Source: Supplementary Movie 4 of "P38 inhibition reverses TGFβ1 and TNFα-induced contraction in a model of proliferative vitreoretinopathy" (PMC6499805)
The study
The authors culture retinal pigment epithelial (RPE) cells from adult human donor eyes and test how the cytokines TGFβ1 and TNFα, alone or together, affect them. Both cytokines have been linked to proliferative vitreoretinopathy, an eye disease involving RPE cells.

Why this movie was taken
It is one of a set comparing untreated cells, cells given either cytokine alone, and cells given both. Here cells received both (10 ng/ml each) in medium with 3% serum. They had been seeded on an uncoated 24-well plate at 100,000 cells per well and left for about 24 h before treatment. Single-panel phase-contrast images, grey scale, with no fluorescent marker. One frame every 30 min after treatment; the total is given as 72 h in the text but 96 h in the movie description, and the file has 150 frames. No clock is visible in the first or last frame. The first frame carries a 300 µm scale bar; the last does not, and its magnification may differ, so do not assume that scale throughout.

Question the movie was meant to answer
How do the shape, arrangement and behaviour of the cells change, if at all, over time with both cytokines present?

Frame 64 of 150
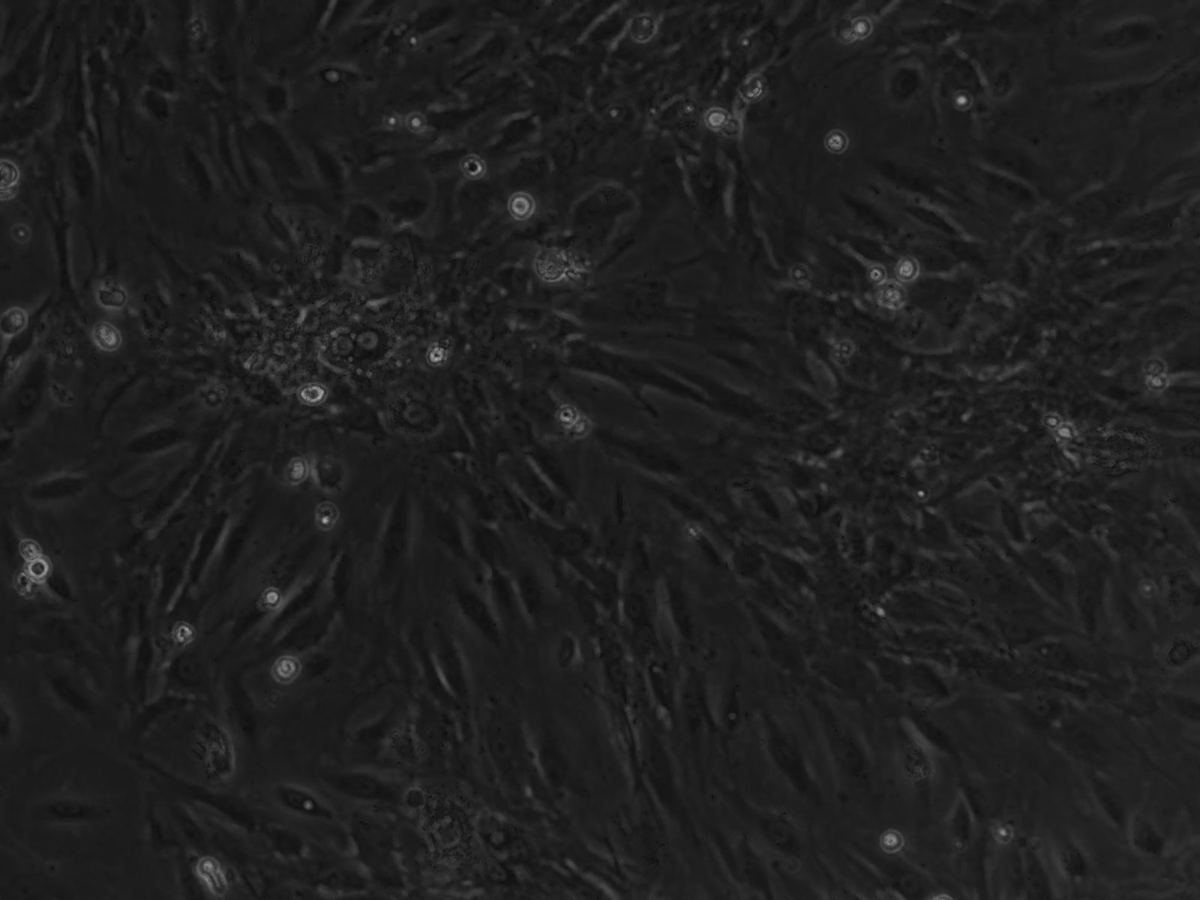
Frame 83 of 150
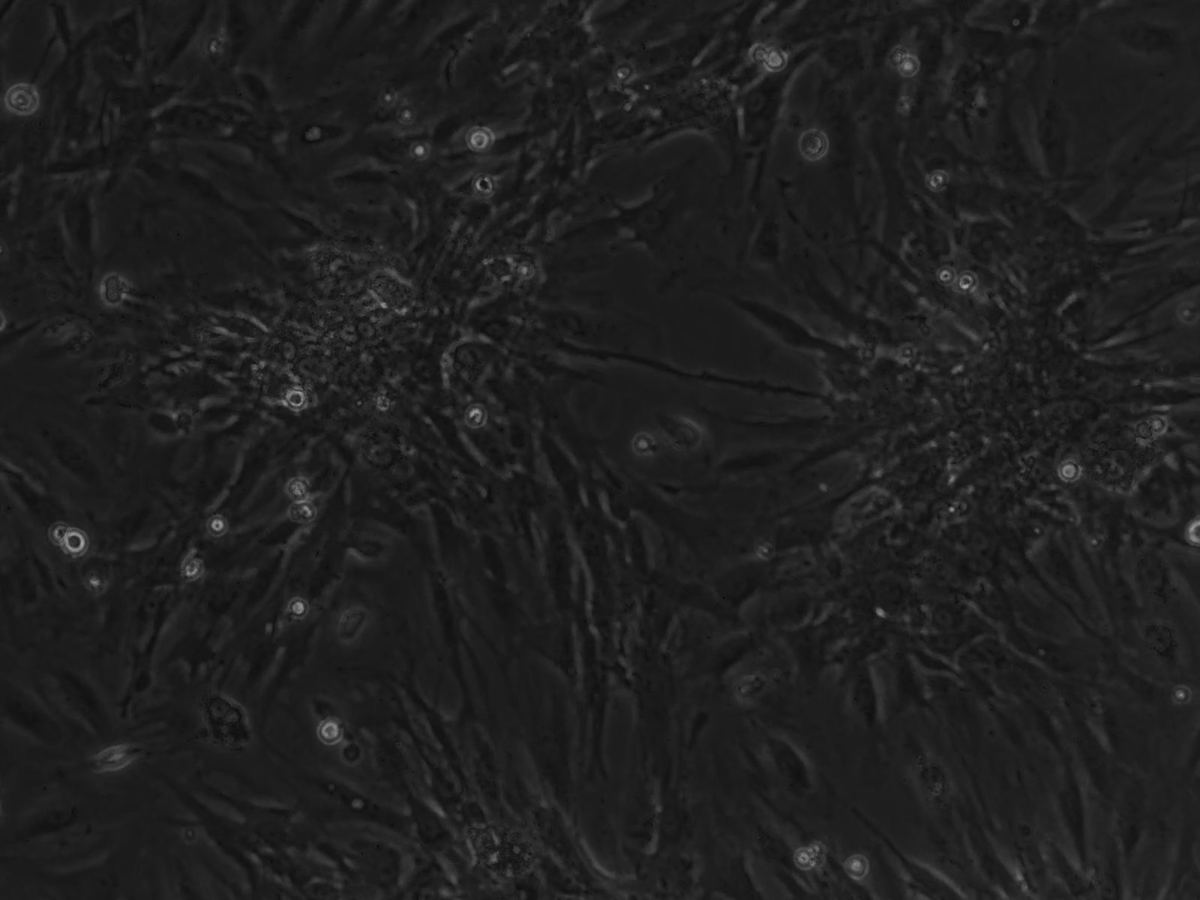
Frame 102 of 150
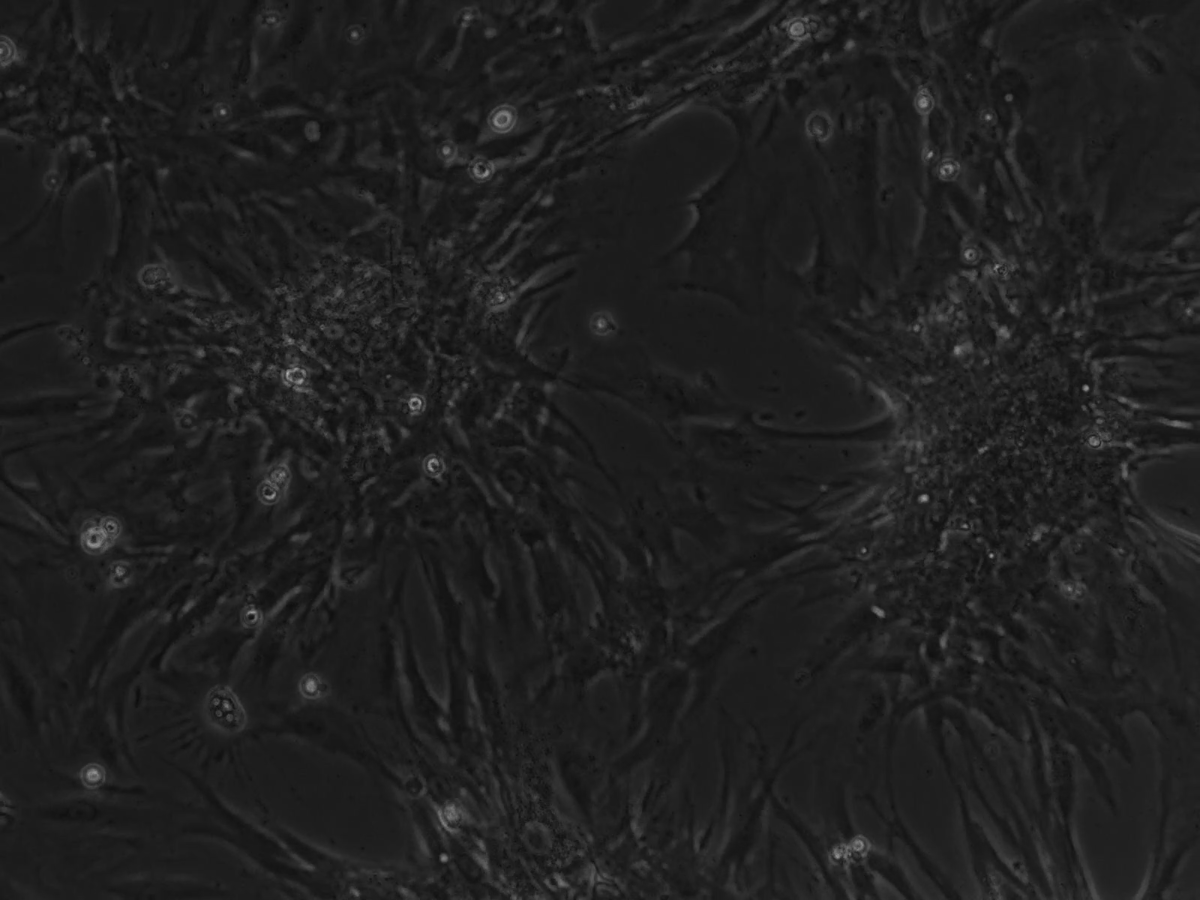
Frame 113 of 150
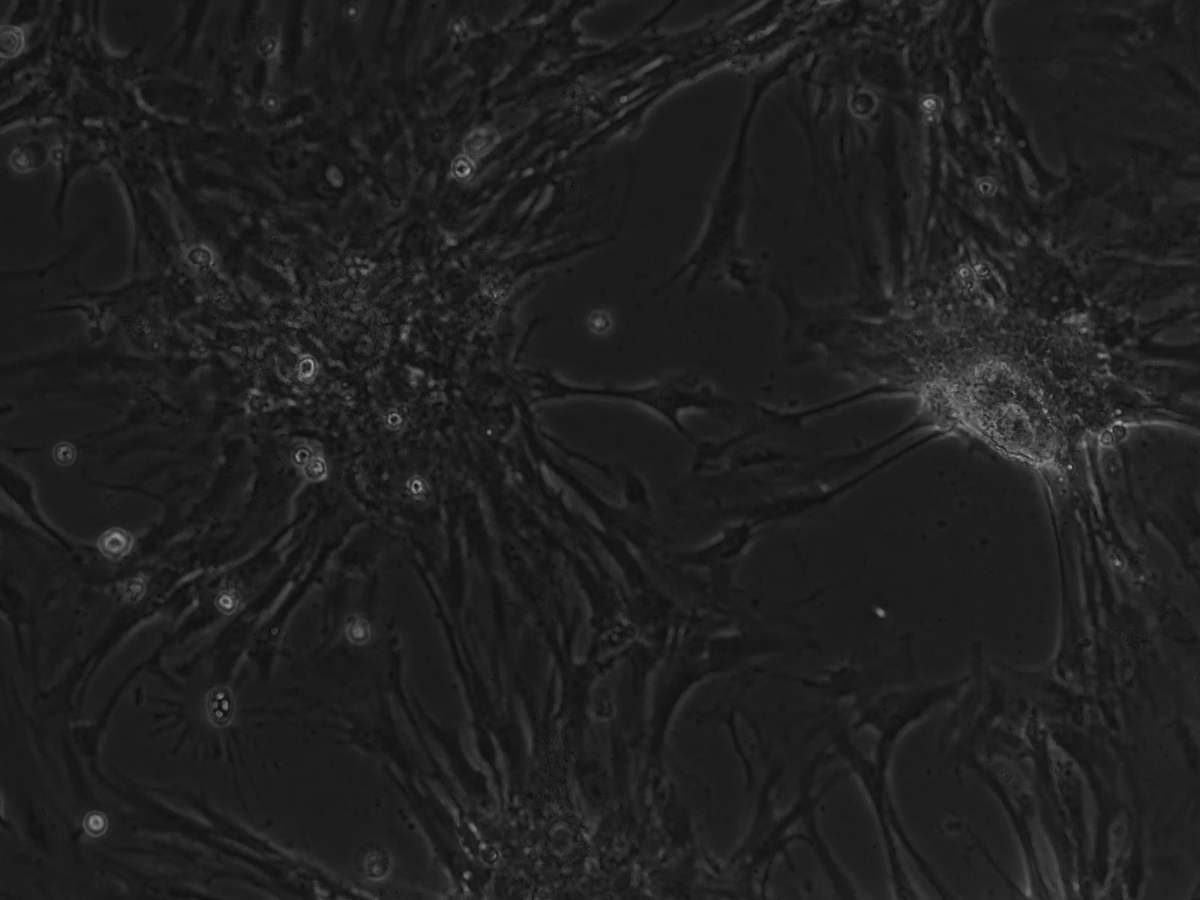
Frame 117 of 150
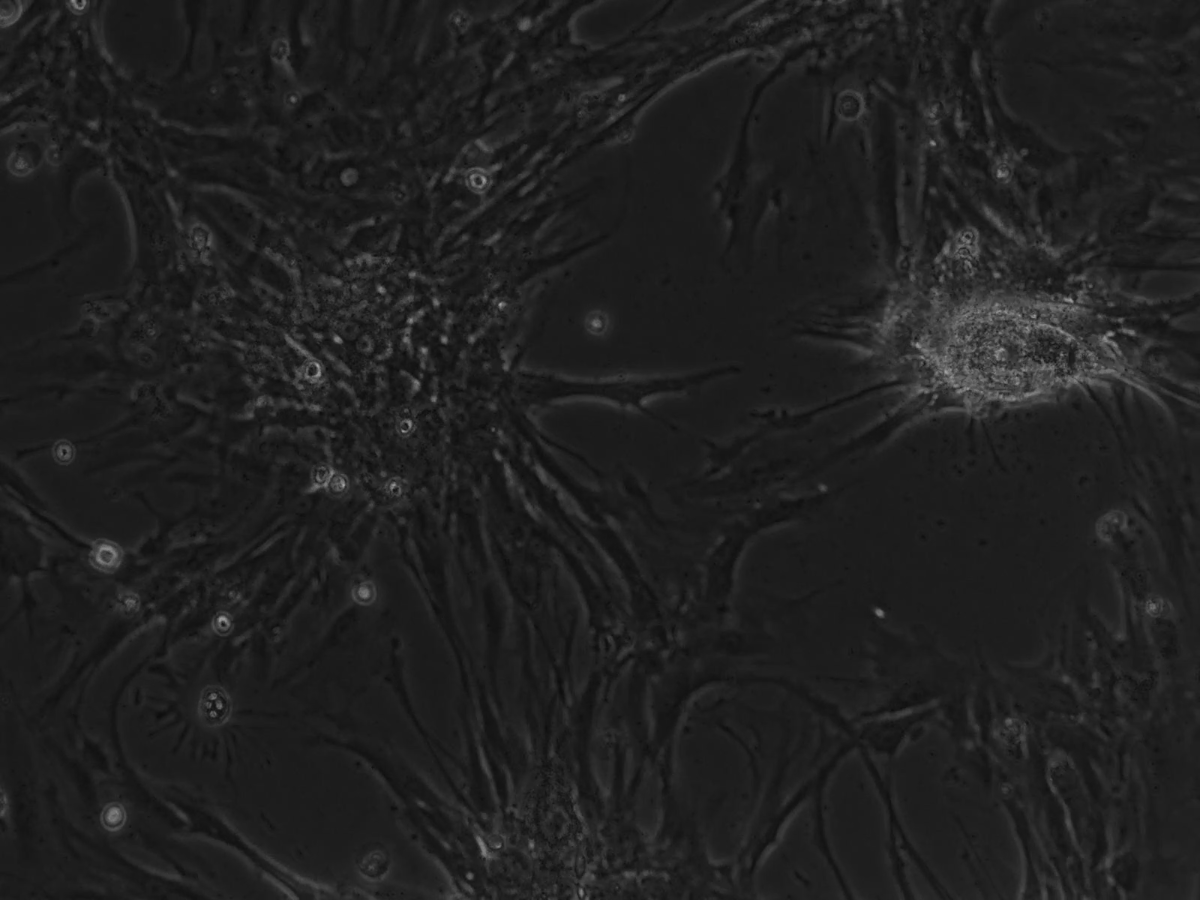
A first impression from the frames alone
A flat RPE layer with both cytokines breaks into nodes, and one node becomes a partly lifted, three-dimensional contractile mass. Frames show loose spindles organising into radial nodes (64-83), clear ground opening between them (83-106), then one node turning thick and phase-bright with taut margins (113-149). Established knowledge: TGFβ can raise contractility and matrix production, and TNFα can loosen junctions. Inference: the combination shifts the balance from substrate adhesion to cell-cell pull, much as contractile membranes form in proliferative vitreoretinopathy. My notes record no such nodes in the companion untreated and single-cytokine fields.

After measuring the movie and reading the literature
Eye cells pull together into lifted contractile clumps
With both TGFβ1 and TNFα, cultured human retinal pigment cells gather into radial clusters, cell-free gaps open, and two of three clusters in this field contract abruptly. This is real, and it is the main result the source paper already reports.

The first reader saw something real. With both cytokines, spindle-shaped RPE cells fill the field, gather into three radial nodes, and leave the ground between them bare. Two of the three nodes then contract into bright, taut masses: the right one from frames 110-111 and the bottom one from frames 121-124, the latter moving out of view by frame 136. The left node, already a patch at frame 1, does not contract by frame 149.

What was not tested comes first. No height or force was measured, so lifting in this field is inferred from phase brightness, although comparable masses round up and leave the substrate in Movie 5. The single-cytokine fields started sparser: TGFβ1 never reached the main field's starting density proxy and TNFα reached it only at frame 128. The TGFβ1 field also gathers a loose, partly radial cluster, and my radial-order score barely separates conditions. Loose gathering is therefore not unique to the combination.

Contraction with reopened ground is the clearer difference. The smooth-ground proxy rises by 0.195 after its minimum in the main field, against 0.002, 0.000 and 0.023 in control, TGFβ1 and TNFα. The control field reached the main field's starting proxy by frame 39 and stayed flat for another 55 h. The right node's lower margin retreats about 290 µm in 2.5 h. A fixed speck excludes drift and rescaling. Masses form in 2 of 2 other movies with both cytokines and in 0 of 3 comparison movies.

The mechanism rests on the authors' experiments, not this movie. They count zero aggregates with either cytokine alone in 26 experiments, abolish masses with blebbistatin or W-7 (Fig. 2), show αSMA and a shift from E- to N-cadherin (Fig. 3), and prevent or reverse masses with a p38 inhibitor (Figs 5 and 6).

None of this is new. The paper describes this very movie in four stages ending in synchronous contraction (Fig. 1c), and ARPE-19 cells given TNFα and TGFβ2 were already known to form contractile foci (PMC5515442). What remains is a node count, one speed, and the remark that the oldest node contracted last or not at all. Low interest: a correct observation that is the paper's central result.

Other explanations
Higher starting density alone (about 4%): for, the main field starts denser, and the single-cytokine fields are not matched; against, the control field reached 0.106 by frame 39, then had 110 more frames (55 h) with no gap or contraction, and the paper counts 0 aggregates without both cytokines.
Piling up or proliferation without contraction (about 2%): for, the field fills until frame 56; against, about 290 µm retreat in 2.5 h and myosin-pathway block.
Cell death and passive detachment (about 1%): for, debris; against, masses stay tethered and taut.
Drift, focus or zoom (under 1%): against, fixed speck, and the left node's brightness stays flat while the right and bottom nodes brighten at different times.

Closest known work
PMC6499805 (source, opened): same movie, phenomenon and interpretation; what is left is only my node count, timing and one speed.
PMC5515442 (opened, 2017): nearest outside paper; TNFα plus TGFβ2 make a flat ARPE-19 layer gather into contractile foci, none with TGFβ2 alone, few with TNFα alone; differs in cell line and isoform.
PMC12798965 (opened, 2026): live imaging of ARPE-19 with TNFα plus TGFβ2 shows multilayered aggregates, gel contraction and some detachment; later, cell line.
PMC10136838 (opened at passages): stem-cell-derived RPE undergo EMT with both cytokines; the passages read do not describe nodes.
PMC8561846 (abstract only): fibrotic deposits in ARPE-19 with both cytokines.

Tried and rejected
Radial-order score as a discriminator: rejected, since single-cytokine fields reach 0.42-0.43; an earlier version returned no output. Bright-node segmentation before frame 110: unusable. Smooth-ground metric on Movie 5: not used because of the well-edge shadow. Density matching by smooth fraction: workable for control only. Search on active dewetting: no close RPE match. My first draft's statements that no node formed in the TGFβ1 field and that ground was lowest at frame 64 are withdrawn.

